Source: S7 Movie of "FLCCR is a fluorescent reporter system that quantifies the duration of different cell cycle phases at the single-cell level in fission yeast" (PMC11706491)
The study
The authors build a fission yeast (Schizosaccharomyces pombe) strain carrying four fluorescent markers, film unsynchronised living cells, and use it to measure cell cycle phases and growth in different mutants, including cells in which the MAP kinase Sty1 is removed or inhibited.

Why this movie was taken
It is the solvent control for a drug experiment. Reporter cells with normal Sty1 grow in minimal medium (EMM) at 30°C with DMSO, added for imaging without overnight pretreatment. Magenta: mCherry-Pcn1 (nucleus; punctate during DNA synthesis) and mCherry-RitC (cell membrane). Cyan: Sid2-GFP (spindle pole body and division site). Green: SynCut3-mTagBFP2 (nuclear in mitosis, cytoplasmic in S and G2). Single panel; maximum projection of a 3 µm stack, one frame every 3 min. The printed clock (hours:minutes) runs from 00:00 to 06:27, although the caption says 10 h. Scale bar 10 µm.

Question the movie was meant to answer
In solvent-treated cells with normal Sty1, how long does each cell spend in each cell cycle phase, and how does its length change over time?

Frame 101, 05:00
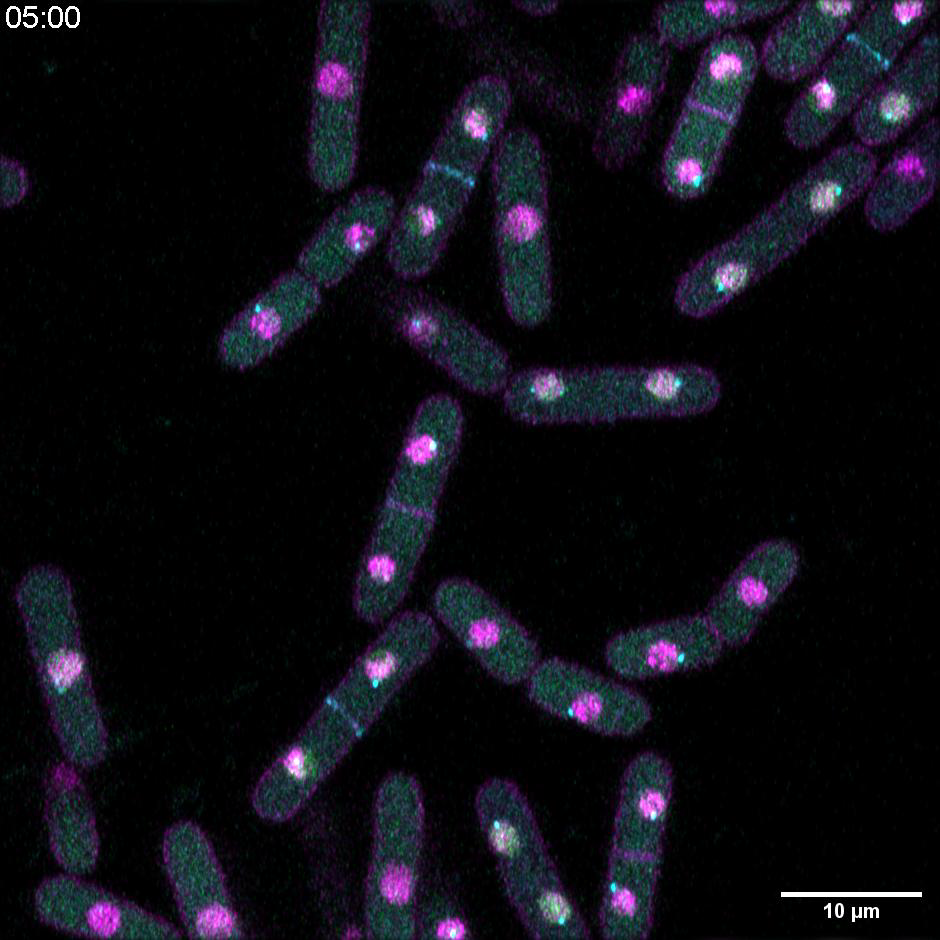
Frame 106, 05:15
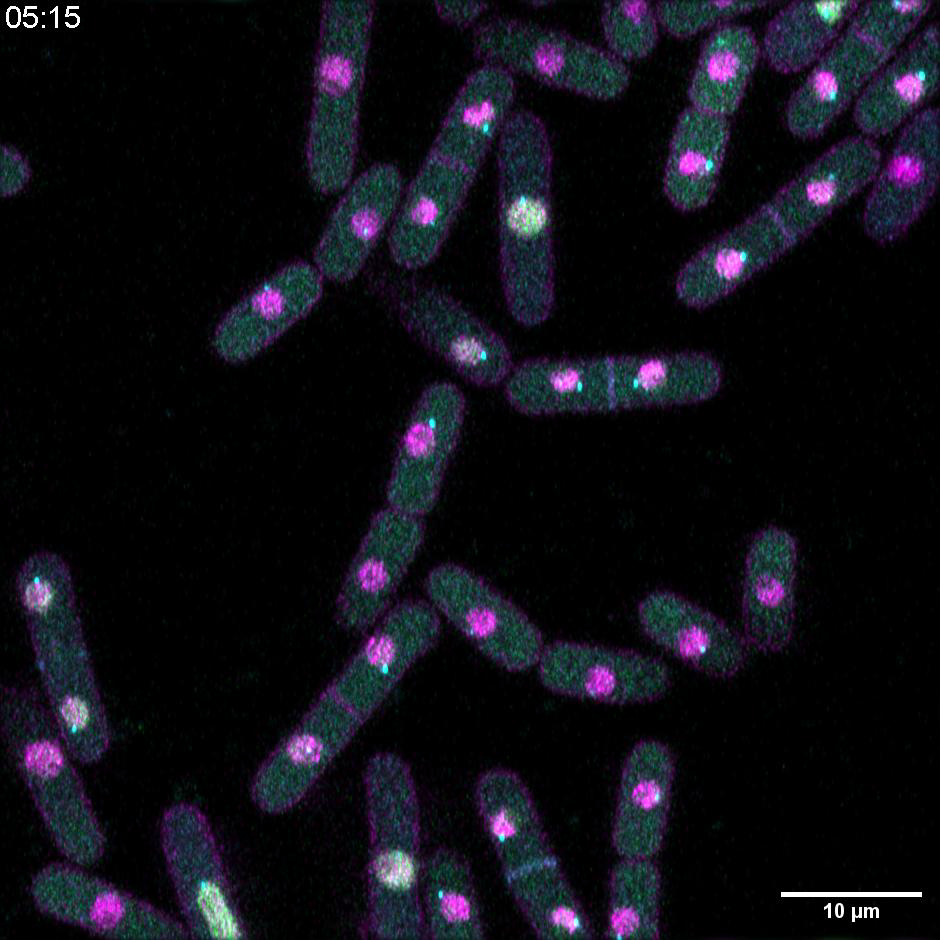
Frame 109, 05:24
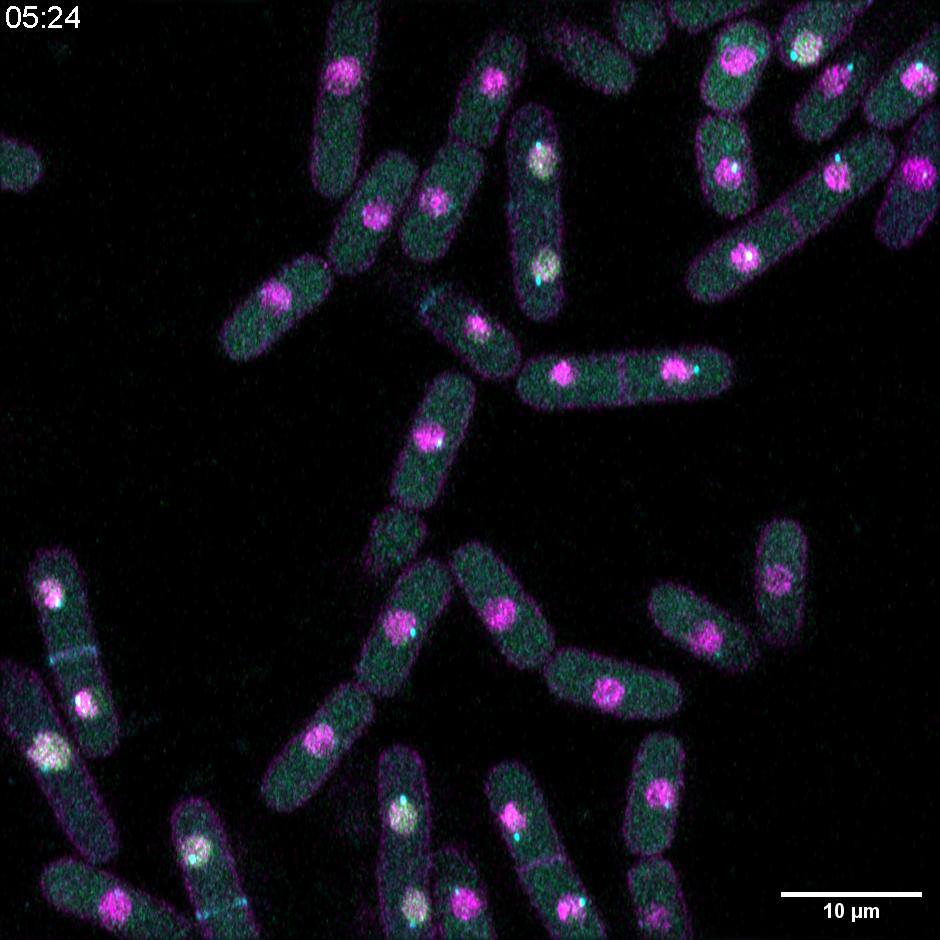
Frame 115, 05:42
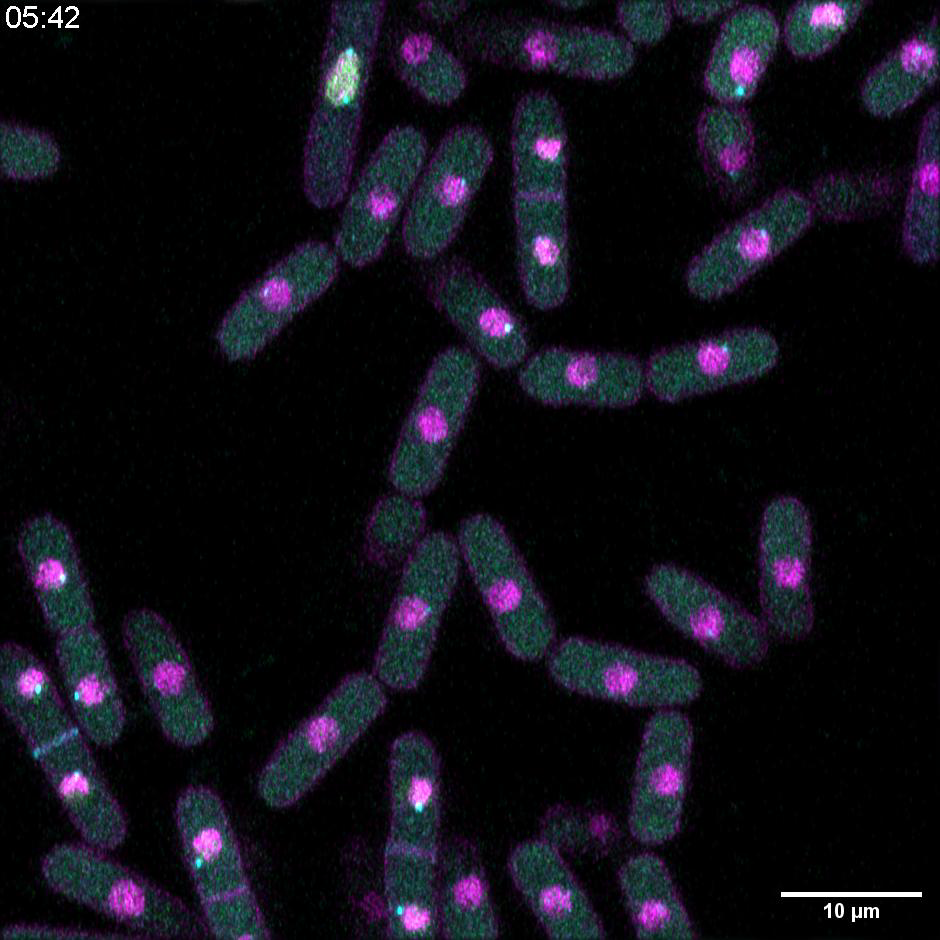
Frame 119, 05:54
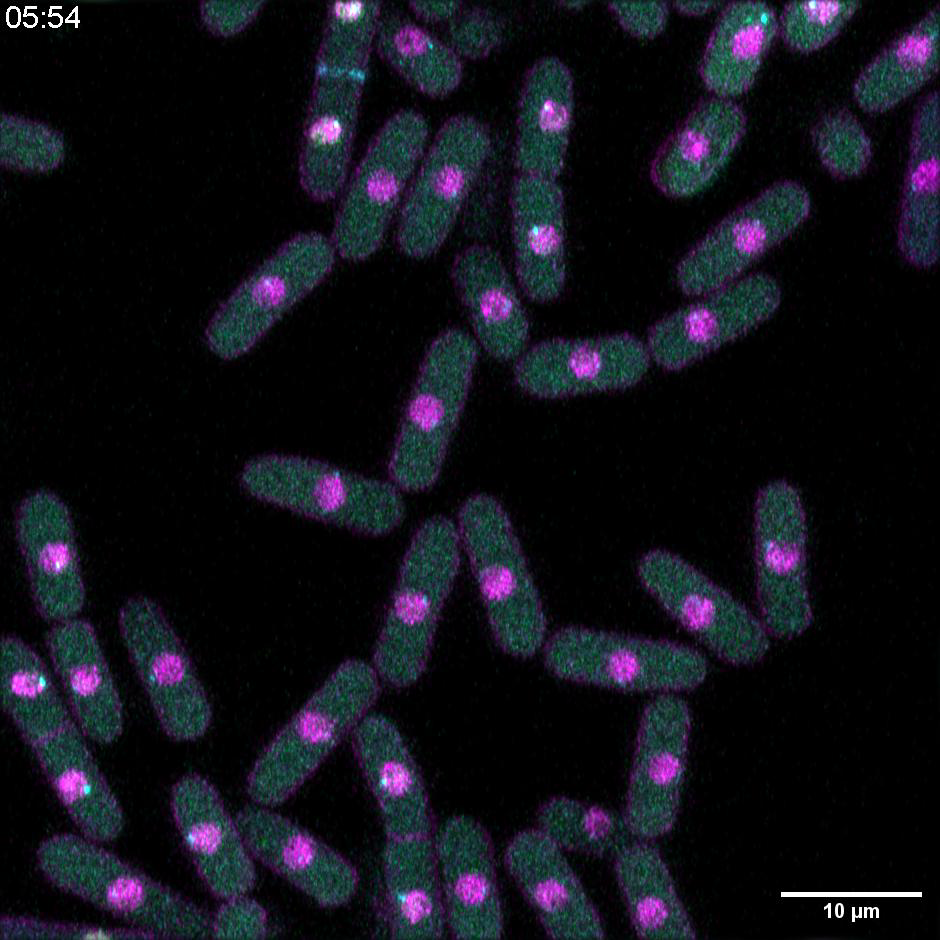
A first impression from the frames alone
The last cohort re-enters mitosis after unusually short cycles. The lower-left cell separated its nuclei at about 04:48 and split at about 05:21. If I have followed its upper daughter correctly through the swing at 05:57, that daughter begins SynCut3 import at about 06:18, roughly 90 min after nuclear separation. The middle cell's left daughter (separation 04:21) takes about 117 min. The tilted right daughter (04:27) takes about 114 min. In the previous filmed generation the same interval was about 130-175 min for the cells I can follow, and one separation to the next took 147-210 min. These three therefore fall below the earlier range, so my summary's G2 range probably misses the fastest cycles. Possible causes (inference): recovery from mounting or fresh DMSO exposure, large birth size (the lower-left mother divided near 17 µm), or ordinary variability. Because the movie stops here, only the fastest cells of this cohort can be seen re-entering, which biases the comparison.

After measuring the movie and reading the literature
A big newborn yeast divides again sooner
Three late-born yeast cells began to divide again sooner than earlier cells in this film, but only one is clearly fast, it was among the largest at birth, and the film stops before the slower cells of its group can be timed.

Two tests the claim needs could not be run: S7 ends at 06:27, so its slower late cells cannot be timed, and no acclimatised culture exists to test recovery from mounting. What can be counted is this: 3 of 23 scored late intervals reached mitosis before the end, and one of these is clearly short.

Fission yeast enters mitosis mainly when large enough, so a daughter born large needs less time. The fast cell is correctly followed: it swings beside its neighbour around 05:51-06:06 without being exchanged, on one continuous track. By a uniform rule it begins sustained SynCut3 import 96-99 min after nuclear separation, or 90 min to the first faint rise. The other two take 120-126 and 117 min, the last partly out of focus. Twelve complete earlier cycles took 132-201 min, so those two are short by only a few frames.

Twenty late intervals were cut off, four of them at 120-132 min, so the cohort as a whole is not shown to be fast. A log-rank test within S7 does favour faster late cells (z = 2.25), but on three events chosen for being short. Late and early cells did not differ in S1 or S11 (z = 1.02 and -0.11); S9 was not testable.

Intervals of 108-123 min recur without DMSO, after overnight DMSO and in sty1-as. Across 112 intervals, 54 of them complete, each extra micrometre at birth goes with about 11 min less, and clock time has no detectable effect.

Evidence against this ordinary reading should be stated. The fast cell is the shortest of 73 complete intervals; the next is 108 min. Its birth length, about 11-11.5 µm after a mother of about 18-19 µm, predicts 139 ± 23 min, leaving it about two standard deviations short. Its mother was scored equally large at birth yet took 174 min, its similarly large sister had not imported at 102 min, and another of the three fast cells was of ordinary size. In S1 the raw times also fall through the film. Size is thus a partial, correlational account.

The paper plots the spread but, in the parts I read, not the history. For this condition cycles are 160 ± 20 min, with a whisker near 120; the larger EMM set reaches about 107. The fast cell implies about 110 min (inference), so it is at the short edge. Fig 4, S1-S4 Figs and the tables were not opened. Compensation by large-born cells is well established, and nothing general is left as new. I score it as ordinary.

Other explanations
1. Recovery from mounting or fresh DMSO. About 12%. For: S7 log-rank z=2.25 (3 events); in S1 the first five cycles took 153-192 min and the last complete ones 111-153 min, a contrast inflated by the film's end. Against: late-versus-early z=1.02 in S1 and -0.11 in S11, and no clock-time effect in the regression. Not testable in S9: no late cell had imported. A DMSO-specific recovery is not directly tested.
2. Identity swap. Not supported: continuous in 1 of 1 focal cell by eye and by track. Under 2%.
3. Import misread from focus or bleed-through. The two central cells show nuclear filling together with cytoplasmic clearing at frame 130. A shift of a frame or two is possible for the out-of-focus tilted cell.
4. End-of-film selection. Present for certain (20 of 23 cut off). It explains why the timed cells are short, not why one is as short as 96 min.

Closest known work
Nearest opened: PMC6345630 (passages): fission yeast time-lapse; growth from birth to division falls with birth size, slopes -0.6 to -0.9. Same: large-born cells compensate within one cycle. Differs: it plots growth, not time.
PMC6488275 (passages): in EMM, division probability rises with size, giving homeostasis with scatter; cites Fantes 1977, "Control of cell size and cycle time in S. pombe" (not opened).
PMC3956294 (abstract only): Cdr2 sizer.
PMC11706491 (source, opened): gives the distribution of cycle times.
Left as new: nothing general; only that one cell in this film lies at the short end.

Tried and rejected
First tracking scripts gave no output; a low nuclear threshold picked up cell bodies, redone in a check. The first segmentation filled gaps between touching cells late in the film and was replaced. A longest-chord length ran into neighbours and was discarded. An apparent 84-min cycle in S9 (track 50) was a misassigned division: its SynCut3 peak is at frame 62, giving about 123 min. Intervals without a SynCut3 peak at the stated separation were dropped, as were lengths outside 7.3-12.6 µm. Only two short cells in other movies were checked by eye. Corrected on review: late-cohort count is 23 with 20 cut off (not 22 and 19); the WT length reference is now Fig 3E, because the Fig 5E rows carry the 3MB-PP1 cycle times; the fast cell is now set against 73 complete intervals.

